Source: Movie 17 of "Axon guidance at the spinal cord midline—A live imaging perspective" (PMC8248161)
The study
The authors culture the intact spinal cord of chicken embryos and film commissural (dI1) axons at the ventral midline, together with the cells of their intermediate target, the floor plate.

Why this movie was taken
It is part of the description of floor plate cells during the period when axons cross the midline. Embryos were electroporated in ovo at HH17-18 with Hoxa1::EGFP-F, which puts membrane-bound (farnesylated) EGFP in floor plate cells; spinal cords were dissected at about HH22 and cultured ventral side down. No gene was perturbed. The movie follows a medial floor plate cell, with attention to its basal foot, in the commissure. EGFP-F is shown dark on a light background. Two orientations appear: the first frame has rostral (r) up and caudal (c) down; the last has dorsal (d) up and ventral (v) down. Spinning disk z-stacks, deconvolved; high magnification stacks were taken every 5-15 min (exact interval here not stated). The printed clock reads 0 min in the first frame and 170 min in the last; it may restart when the view changes. Scale bar 10 µm. Black arrows are the authors' marks.

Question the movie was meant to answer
What is the shape of a medial floor plate cell's basal foot in each axis, and does it change over time?

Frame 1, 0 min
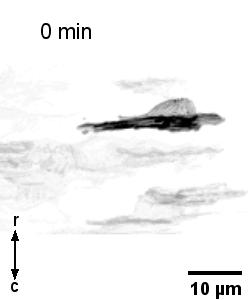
The floor plate is a strip of glia-like epithelial cells at the ventral midline, each reaching from the central canal to the basal surface of the spinal cord. Here dI1 commissural axons cross from one side to the other, threading among the cells' basal ends. From other work, floor plate cells guide these axons with secreted cues such as netrin-1, Shh and Slits, and with contact molecules such as NrCAM. In chick, their basal processes split into pillars much wider left-right than rostrocaudally, and single growth cones squeeze between them [PMC7775108], so the form of the foot helps define the surface a growth cone meets. Farnesylated EGFP outlines only the floor plate membranes; the axons are unlabelled. With no gene perturbed, the movie asks how the foot is shaped in each axis and whether it stays that way.

At this first time point, one strongly expressing cell has a foot that is a narrow plate, roughly 27-28 µm mediolaterally but only about 3 µm rostrocaudally, so its long axis parallels the expected path of crossing axons. Its membrane is streaked lengthwise, perhaps folds or ridges, and its ends are ragged with short protrusions. The paler dome on the rostral side is probably the cell's process leaving the foot toward the central canal, seen nearly end-on, though a thin lamella is possible. Fainter neighbours share the orientation, suggesting a common tissue alignment with gaps between feet where axons could pass. Motility cannot be judged yet.

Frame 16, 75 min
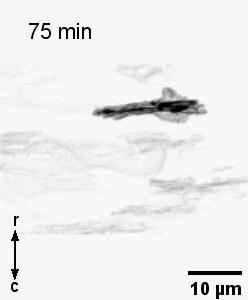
The basal foot remodels continually while keeping its mediolateral alignment, so its plate shape is maintained by a moving membrane. Its span falls from about 27 to 22 µm in the first 25 min, almost entirely by retraction of one end, and to about 21 µm by 35-40 min as the opposite end shortens too. It recovers to about 24 µm by 60 min, then drops to about 21 µm, while the dense core stays only 2-3 µm thick rostrocaudally. Each end also sends out a fine, transient protrusion (authors' arrows): a beaded one reaches about 5 µm at 50 min and is gone ten minutes later, and a shorter one leaves the opposite end at 65 min. Neighbouring feet drift by less than 1 µm along this axis, so these are the cell's own movements.

The pale rostral dome shrinks to a small knob between 60 and 75 min as a pale caudal flap becomes prominent. If the dome is the process rising out of view, the process is probably leaning or bowing caudally above a foot that holds its place; a ruffling lamella would look similar from this side. Actin turnover likely drives the tip movements, perhaps letting the foot probe or accommodate passing axons, but neither actin nor axons are labelled. Fainter neighbouring feet keep the same orientation, consistent with a shared tissue alignment.

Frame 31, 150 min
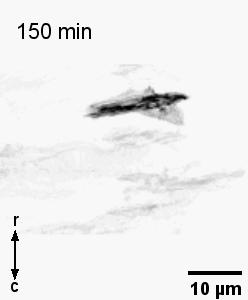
The pale membrane beside the foot makes its largest caudal excursion while the dense core keeps its plate form. The flap seen at 75 min swells from about 3 to nearly 8 µm beyond the core by 90 min, and at 95 min it is a rounded profile about 8 µm across with a dense rim and a paler centre. A membrane-bound tube or swelling viewed end-on would look like this, so the cell's process is probably widening and bowing above the foot; a curled ruffle spread by the foot itself is possible but less likely. By 105-125 min it is a ragged remnant about 5 µm deep, and by 150 min a smooth triangle.

The core shortens from about 21 to 16-17 µm by 110 min, stays short until 135 min, then lengthens to about 19 µm by 150 min. Shortening is therefore reversible, not a progressive collapse. Even while shortest, the foot keeps probing: fine protrusions of 1-2 µm leave one end at 105-115 min and the opposite end at 115 min (authors' arrows). A fainter neighbour's arched edge, clear at 75-85 min, also disappears, so such changes are probably not unique to this cell. From about 125 min this foot and its neighbours shift sideways together by about 3 µm and tilt by a few degrees, which suggests tissue or sample movement rather than active turning.

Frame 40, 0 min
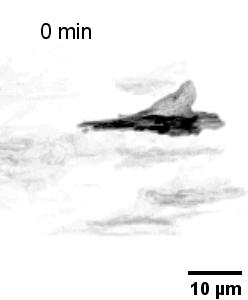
Up to 170 min the foot keeps its mediolateral plate at about 19-21 µm while its edges continue to remodel: a low rostral edge with two horn-like spikes rises between 160 and 170 min, as the pale membrane on the caudal side rounds up and shrinks. A fainter neighbour extends a hooked protrusion by 165 min, then loses it, so edge motility is not unique to this cell. The foot and its neighbours keep shifting sideways together, so that drift belongs to the tissue or sample.

The clock then returns to 0 min and the first stack is being tilted, so the cell has not regrown. With a small tilt, the rostral dome lengthens from about 4 to 6-7 µm into a tapering, rounded peak, while the plate stays just as long. The dome therefore extends substantially through depth, as expected of the base of the process rising dorsally toward the cell body. Because so small a tilt moves it by 2-3 µm, leaning of the process or of the tissue could account for much of the pale membrane's apparent switch from rostral to caudal.

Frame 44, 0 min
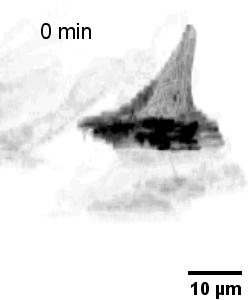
The cell's third dimension now appears: its basal foot is the flared end of a process that rises dorsally, as expected of an epithelial cell spanning from basal surface to central canal. The clock stays at 0 min while the view turns, so the peak's growth from about 6 to 17 µm above the dense plate is geometry, not extension. The foot remains about 27 µm wide mediolaterally and tapers asymmetrically to a process about 2 µm across, steep on one side and sloping on the other. The process ends bluntly, probably where the stack stops, so the cell body is not seen.

This settles the rostral dome as mainly the dorsal process seen nearly end-on. Fine lengthwise lines on the process may be membrane folds, though deconvolution could exaggerate them. The strongest EGFP-F lies in the most basal 6 µm or so, suggesting folded membrane packed where axons probably cross, though stretching through depth may inflate this figure.

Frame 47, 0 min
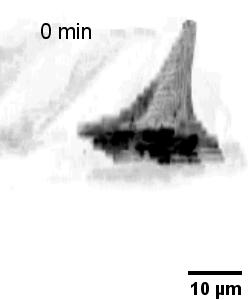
Seen almost fully from the side, the medial floor plate cell stands as a dorsoventral wedge: a broad basal foot narrowing into a slender process directed toward the central canal. The clock remains at 0 min, so the process's apparent rise from about 17 to 20 µm above the dense foot reflects the view turning, not growth. The foot stays about 27 µm wide mediolaterally, making this cell broad across the midline but thin along the rostrocaudal axis.

Fainter neighbouring feet, which seemed to lie well below this one, converge to nearly its level, suggesting that the feet share a basal layer through which axons probably cross. A faint neighbouring process slants dorsally toward this cell, and its blunt upper limit near the same height supports the stack ending there rather than the cells. EGFP-F remains strongest in the basal 6–7 µm, probably where membrane is most folded, although the stepped edges reflect coarse depth sampling.

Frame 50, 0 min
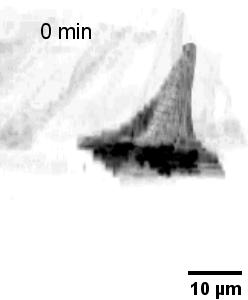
The medial floor plate cell keeps its dorsoventral wedge shape as the view passes through true side-on and slightly beyond. The clock stays at 0 min, so the drop in the process's height above the dense foot, from about 20 to 19 µm, is geometry rather than retraction, and the foot stays about 27 µm wide. At side-on, this process and the faint labelled ones beside it end in one straight line. That strongly supports the stack ending there, with the cells probably continuing toward the central canal.

Fainter neighbours' feet also fall into line with this one and then separate again, as expected for cells at different rostrocaudal positions sharing one basal layer. One neighbour's pale process now shows above this cell's cut end, nearly parallel to it. Processes on either side slope inward as they rise, suggesting more lateral cells lean toward the midline while this medial one stands upright. Axons probably cross at this foot level, but they remain unlabelled.

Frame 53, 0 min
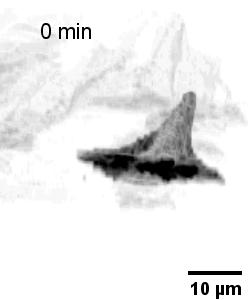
The medial floor plate cell keeps its form while the view tilts well past side-on. The clock remains at 0 min, so the process's drop from about 19 to 12 µm above the dense foot is foreshortening, not retraction. The foot is still about 27 µm wide mediolaterally, with one steep and one sloping flank rising from it.

Two fainter feet now separate from this cell's foot, one on either side along the rostrocaudal axis, as flat bands roughly 10–15 µm wide that run nearly parallel to it. This supports the earlier reading of mediolateral plates sharing one basal layer, stacked along the cord with gaps that axons could pass through, although unlabelled cells may fill some of the space. A neighbour's pale process narrows toward one band and may belong to that foot. EGFP-F stays strongest in this cell's foot from the new angle too, so its basal enrichment does not depend on one viewpoint.

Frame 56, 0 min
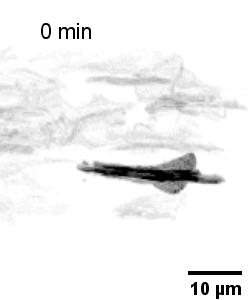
The medial floor plate cell reveals again how thin its basal foot is as the view swings toward the foot's opposite face. The clock holds at 0 min, so the process's drop from about 12 to 3 µm above the foot is foreshortening. The foot stays about 27 µm wide mediolaterally, but its dense core narrows to about 3 µm and its lengthwise streaks return, supporting membrane folds or ridges within a thin plate.

A rounded lobe emerges on the side opposite the process tip, reaching about 3 µm from the foot. It lies where the rostral dome lay in the first view, now turned over, so it is probably the same part of the process: its lower wall leans rostrally out from the plate, while its more dorsal tip projects to the other side only because the view is still tilted. No separate lamella is needed to explain it.

Neighbouring feet also narrow to slender parallel bands, one only about 5 µm away, so a thin mediolateral plate is probably a shared form, with narrow spaces between that unlabelled axons could use.

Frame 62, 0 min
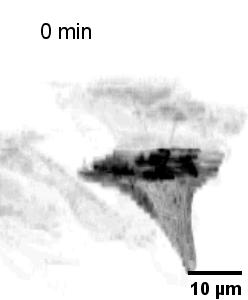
The medial floor plate cell is now viewed from the opposite side, its process still running dorsally from the foot. The clock stays at 0 min, so the process's lengthening from about 4 to 17 µm is the view turning, not growth. The foot remains about 27 µm wide mediolaterally, with the same steep and sloping flanks, tapering to about 2 µm. Because the stack is projected through its full depth, this view is almost a mirror image of the earlier one and does not show the cell's second face independently.

The rounded lobe becomes continuous with the process as it swings out, which confirms that it was part of the process wall. A denser strip along the sloping flank persists through several angles and is probably a membrane fold or thickened edge. EGFP-F is again strongest in the basal 6 µm or so, but patchily, suggesting uneven folding.

One neighbour's thin stalk rises from its foot, and another's broader process slants toward the midline, consistent with a shared foot-and-process form.

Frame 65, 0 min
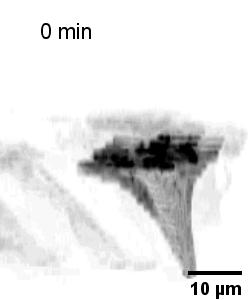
The medial floor plate cell returns to its dorsoventral wedge profile, a broad basal foot narrowing toward the central canal. The clock stays at 0 min, so the process's lengthening from about 17 to 20 µm is the view turning, not growth, and the foot still spans about 27 µm mediolaterally. The outline mirrors the first side view, as a projection through the whole stack must, so it cannot tell whether the rostral and caudal faces of the plate differ.

Neighbouring feet fall back almost to this foot's level, and the slanting processes end in a nearly common line close to this cell's cut tip, in keeping with a shared basal layer and a stack that stops before the apical ends. Those processes lean steeply toward the midline while this one stands nearly upright. A pale neighbouring process also emerges beside the steep flank.

Dense EGFP-F again fills the basal 6 µm or so, with paler breaks between its clumps. They probably mark uneven folding; whether axons occupy any of them cannot be seen.

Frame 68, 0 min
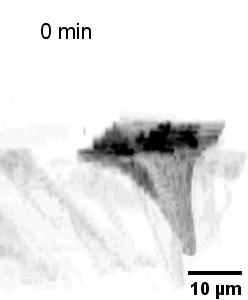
The medial floor plate cell keeps its dorsoventral wedge as the view passes true side-on again and slightly beyond. The clock stays at 0 min, so the process's drop from about 20 to 19 µm is foreshortening, and the foot still spans about 27 µm mediolaterally.

At side-on, a neighbour's pale foot sinks into this foot's level and the labelled processes again end in one line, the same shared basal layer and dorsal cut seen from the first side. Just past it, a neighbour's faint, slender process appears beside the sloping flank, nearly parallel to this one and about 5 µm past its cut end, as expected of a cell at another rostrocaudal position.

This foot's basal edge is not level: its end beneath the sloping flank sits about 5 µm more dorsal than its flat remainder. The foot may simply hold that tip off the basal surface at this moment. Alternatively the basal surface curves up away from the midline, as the more dorsal foot of a lateral neighbour on that side suggests; a tilted sample or the stack's ventral limit could contribute.

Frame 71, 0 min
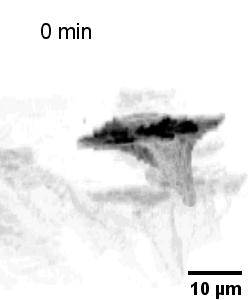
The medial floor plate cell keeps its wedge form as the view tilts away from side-on. The clock stays at 0 min, so the process's drop from about 19 to 13 µm above the dense foot is foreshortening. The foot still spans about 27 µm mediolaterally, while its dense band thins from about 6 to 4–5 µm, as expected of a narrow plate turning toward its basal face.

Neighbouring feet separate again on both sides: one as a band about 15 µm wide, the other about 10 µm and much fainter. They are the same bands seen when the view tilted past side-on from the other direction, and remain consistent with mediolateral plates spaced along the cord within one basal layer. Axons could cross between them, but the gaps may hold unlabelled cells. A slender stalk meets the wider band near its end and may be that foot's dorsal process.

A pale lobe now shows beside the sloping flank. It may be bowed process wall, or another cell's membrane lying behind.

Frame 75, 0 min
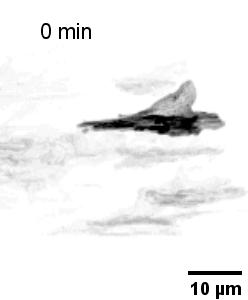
The medial floor plate cell turns through a near end-on view, and its dorsal process swings from one side of the thin basal foot to the other. The clock holds at 0 min, so this is geometry: the process shortens from about 13 to 3 µm on one side while a rounded dome emerges opposite. Both show together briefly, then a single tapering peak stands about 6–7 µm from the foot. Exactly end-on, the first stack showed pale membrane almost only rostrally, so the lower process leans rostrally from the plate, and a tilt of about 10 degrees is enough to carry its tip past the caudal edge.

A similarly small lean of the cell or the tissue could therefore move pale membrane from the rostral to the caudal side during the time series. Changes at the foot's tips and its fine spikes are better evidence of motility, because they lie in the plate itself.

The foot stays about 27 µm wide, with a core only 2–4 µm thick. Neighbouring feet resolve into roughly parallel bands about 5, 13 and 18 µm away on one side, consistent with plates stacked along the cord and spaces that unlabelled axons could use.

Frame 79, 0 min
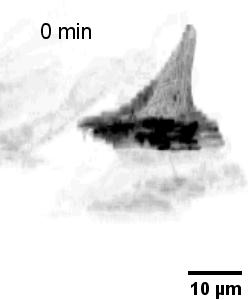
The medial floor plate cell again reveals its dorsal process, because the turn of the same stack has come full circle and its first tilt is repeated exactly. The clock stays at 0 min, so the process's lengthening from about 6 to 17 µm above the dense foot is geometry. The foot still spans about 27 µm mediolaterally and shows the same steep and sloping flanks; nothing here adds to the evidence for motility or counts as a second measurement of shape.

A small dense spot about 1 µm across keeps its place on the process wall through the turn. It may be a membrane fold or a cluster of internal membrane, although one stack cannot exclude a speck of noise sharpened by deconvolution. The process's paler cut tip may be a single wall left where the stack slices the membrane tube.

A neighbour's hair-thin stalk, about 3–4 µm long, rises from a denser point on its foot, perhaps a fine protrusion or a thin sheet seen edge-on. A more lateral process leans toward the midline with denser margins, as expected of membrane-bound EGFP-F outlining a cell.

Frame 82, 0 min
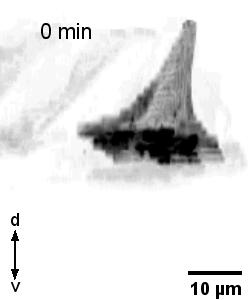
The medial floor plate cell comes to rest as a dorsoventral wedge. The dorsal and ventral marks now confirm that its slender process points toward the central canal and its broad foot toward the basal surface. The clock is still at 0 min, so the process's rise from about 17 to 20 µm above the dense foot is geometry. These views repeat the first tilt, so they fix the starting shape without testing it again: a foot about 27 µm wide, with EGFP-F densest in the basal 6–7 µm, paler breaks between its clumps, and the tip beneath the sloping flank about 5 µm more dorsal than the foot's flat basal edge.

Neighbouring feet converge to within a few micrometres of this one, consistent with a shared basal layer, while a lateral neighbour's process leans steeply toward the midline. The hair-thin stalk on a neighbour's foot vanishes after a slight turn, so it was probably a sheet caught edge-on or a chance overlap, not a protrusion.

From this fixed side view, any change once the clock advances would bear on the foot's dorsoventral motility.

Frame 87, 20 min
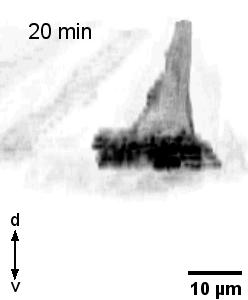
The medial floor plate cell reshapes its basal foot from one end while its dorsoventral wedge persists. As the clock advances in this fixed view, the foot narrows mediolaterally from about 27 to 24 µm. This shortening, seen earlier from the basal side, comes mostly from the end beneath the sloping flank: its thin, dorsally placed tip withdraws about 2.5 µm, while membrane fills in ventrally, turning a tapered end into a blunt one by 10 min. The opposite tip holds its position. The raised tip was thus a transient shape of this end of the foot, not a fixed feature of the basal surface.

The dense foot stays about 7 µm deep, though its EGFP-F clumps rearrange within minutes, suggesting changing folds. A denser strip on the sloping flank shortens and shifts dorsally as the flank steepens, perhaps as membrane is drawn in from the retracting tip. Local actin remodelling probably drives this; passing axons could contribute, but both are unlabelled.

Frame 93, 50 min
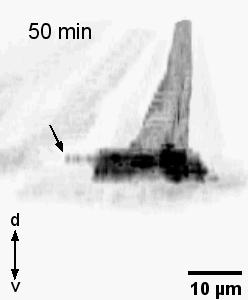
The medial floor plate cell sends a thin protrusion laterally from one end of its basal foot, the same beaded one seen from the basal side at 50 min. It is a faint bump at 40 min, reaches about 3 µm by 45 min and about 5 µm by 50 min, roughly 0.4–0.5 µm/min. It leaves the dorsal half of the foot rather than its basal edge, so it probably probes within the layer where axons cross. Filopodium-like actin growth is likely, though the beading could partly be noise in a faint signal.

The opposite tip, which had held until now, loses about 2.5 µm of dense membrane by 30 min, leaving faint membrane beyond its end. The end bearing the protrusion retracts until 25 min, then advances about 3 µm by 50 min. The two ends therefore remodel independently, as the dense foot shortens from 24 to about 20 µm, then partly recovers.

EGFP-F gathers into a knot beneath the steep flank, suggesting redistributed folds. The denser strip on the sloping flank rises to about 17 µm above the basal edge by 40 min, then fades. The foot and its neighbours all sink ventrally by about 2 µm, so tissue drift accounts for much of the process's apparent lengthening.

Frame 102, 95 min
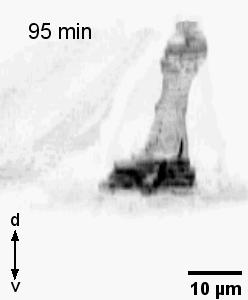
The medial floor plate cell now remodels along its whole visible height. Its beaded lateral protrusion is gone by 60 min, and the opposite end sends out a thin basal one of about 2–3 µm at 65–70 min (authors' arrow), lost by 80 min. The foot narrows from about 23 to 18 µm but stays about 6 µm deep. Its EGFP-F knot disperses after 70 min into patches around a pale gap, suggesting loosened folds or perhaps room for an unlabelled axon.

Above the foot, the sloping flank collapses inward and the upper process bows from 80 min, then swells to about 8 µm wide by 95 min, roughly double, with a dense band. The swelling widens first near the top of the stack, so it appears to enter from the dorsal side. It occupies the same mediolateral stretch as the rimmed caudal profile seen from below at 95 min, so the two are one structure: a bulge of the process bowing caudally. The cell body or nucleus may be descending; in the authors' fixed sections, floor plate nuclei of about this width lie just above the commissure. Folding or bulging of the process wall is equally possible, because no nuclear marker is present.

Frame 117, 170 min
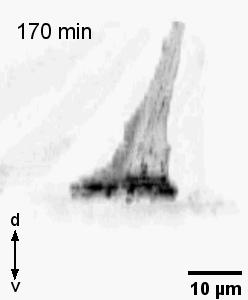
The medial floor plate cell's upper swelling travels basally along its process and flattens as it goes. The widest point of the bulge lies about 26 µm above the foot's basal edge at 95 min, 21 µm at 105 min and 18 µm at 115 min. A denser patch on the sloping flank moves with it, to about 13 µm by 120–125 min and to the flank's base by 130–135 min. This unbroken descent, roughly 0.4–0.5 µm/min, supports one travelling structure, and neighbouring feet sink only about 1 µm meanwhile, so it is not drift. It is probably a membrane fold or bulge, since no broad round swelling persists; a nucleus that turned back or deformed is not excluded.

The foot is shortest, about 17 µm, from 110 to 135 min, then respreads to 19 µm by 140 min and 20 µm by 170 min, while thinning from about 6 to 4 µm deep. Allowing for the sideways drift shared with neighbours, the end beneath the sloping flank advances about 3 µm and the opposite end holds. Respreading begins as the dense membrane reaches that flank's base, so membrane arriving from the process could feed it, though local actin remodelling could suffice.

The pale gap closes by 110 min, and another pale recess opens at the basal edge by 135 min, so such spaces are transient. The process leans as neighbours shift too, suggesting tissue drift. The foot remains a mediolateral plate, but its edges, depth and folds keep changing.

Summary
Floor plate cells span the ventral spinal cord from central canal to basal surface, and their basal feet help form the terrain that commissural axons cross. Here one medial cell has a foot shaped as a thin mediolateral plate beneath a tapering dorsal process, which the stack cuts short. Rotating the 0 min stack showed that the pale dome beside the foot in the basal view was this process leaning rostrally; the large caudal profile at 90–100 min was a swelling of the same process.

The foot remodels while keeping its alignment. Its span falls from about 27 µm at 0 min to 24 µm by 20 min and 16–18 µm around 95–110 min, then recovers to about 20 µm by 170 min. A lateral protrusion grows about 5 µm by 50 min and is gone by 60 min; the opposite end makes a shorter basal one at 65–70 min, and both tips put out 1–2 µm spikes at 105–115 min. The process swells at 95 min, and the bulge then travels down to the foot. Actin probably drives these changes, perhaps in response to axons, but neither is labelled.

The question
The movie answers the shape question clearly for this cell. The basal view at 0 min shows a foot about 27 µm mediolaterally but only 3 µm rostrocaudally; the side view shows it about 6–7 µm deep, flaring from a slender process. The opposite views in the rotation are mirror projections, so they do not test the two faces separately. Fainter neighbours look similar, a fixed medial cell in the authors' Movie 19 has the same form (about 16 by 2 µm, with a second, smaller foot), and other work in chick describes pillars flattened the same way [PMC7775108].

It also shows that the foot changes: both views of the series show shortening, partial respreading and transient protrusions, and the side view shows thinning to about 4 µm by 170 min. The core's rostrocaudal thickness stays at 2–3 µm throughout, but thin rostrocaudal sheets are hard to separate from the leaning process. One bright cell cannot establish how typical the dynamics are, and the cause is untested.

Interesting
1. The foot's two ends remodel independently: one retracts by 20–25 min while the other holds until about 30 min, and after 135 min one advances about 3 µm while the other holds. Local contact with axons could control each end. The asymmetry is fairly certain because neighbour drift was allowed for; the cause is a guess. Labelling dI1 axons in a second colour, or reducing their number, would test it.

2. The process swells to about 8 µm at 95 min, and the bulge descends at roughly 0.4–0.5 µm/min until dense membrane reaches the foot at 130–135 min, just as respreading begins. Membrane may travel basally to feed spreading. I am confident of the descent and its timing, but not of the causal link, and a nucleus could have started it. Photoconverting a membrane label in the process, with a nuclear marker, would test transport against nuclear movement.

3. EGFP-F is concentrated in the foot, with shifting clumps and a transient pale gap at about 70–110 min. Folded membrane may enclose axons: the authors' Movie 21 shows fixed floor plate feet as a dense meshwork with axons running through it. The enrichment is clear, its meaning in this cell uncertain. Electron microscopy or expansion microscopy with labelled axons would show whether axons occupy such gaps.

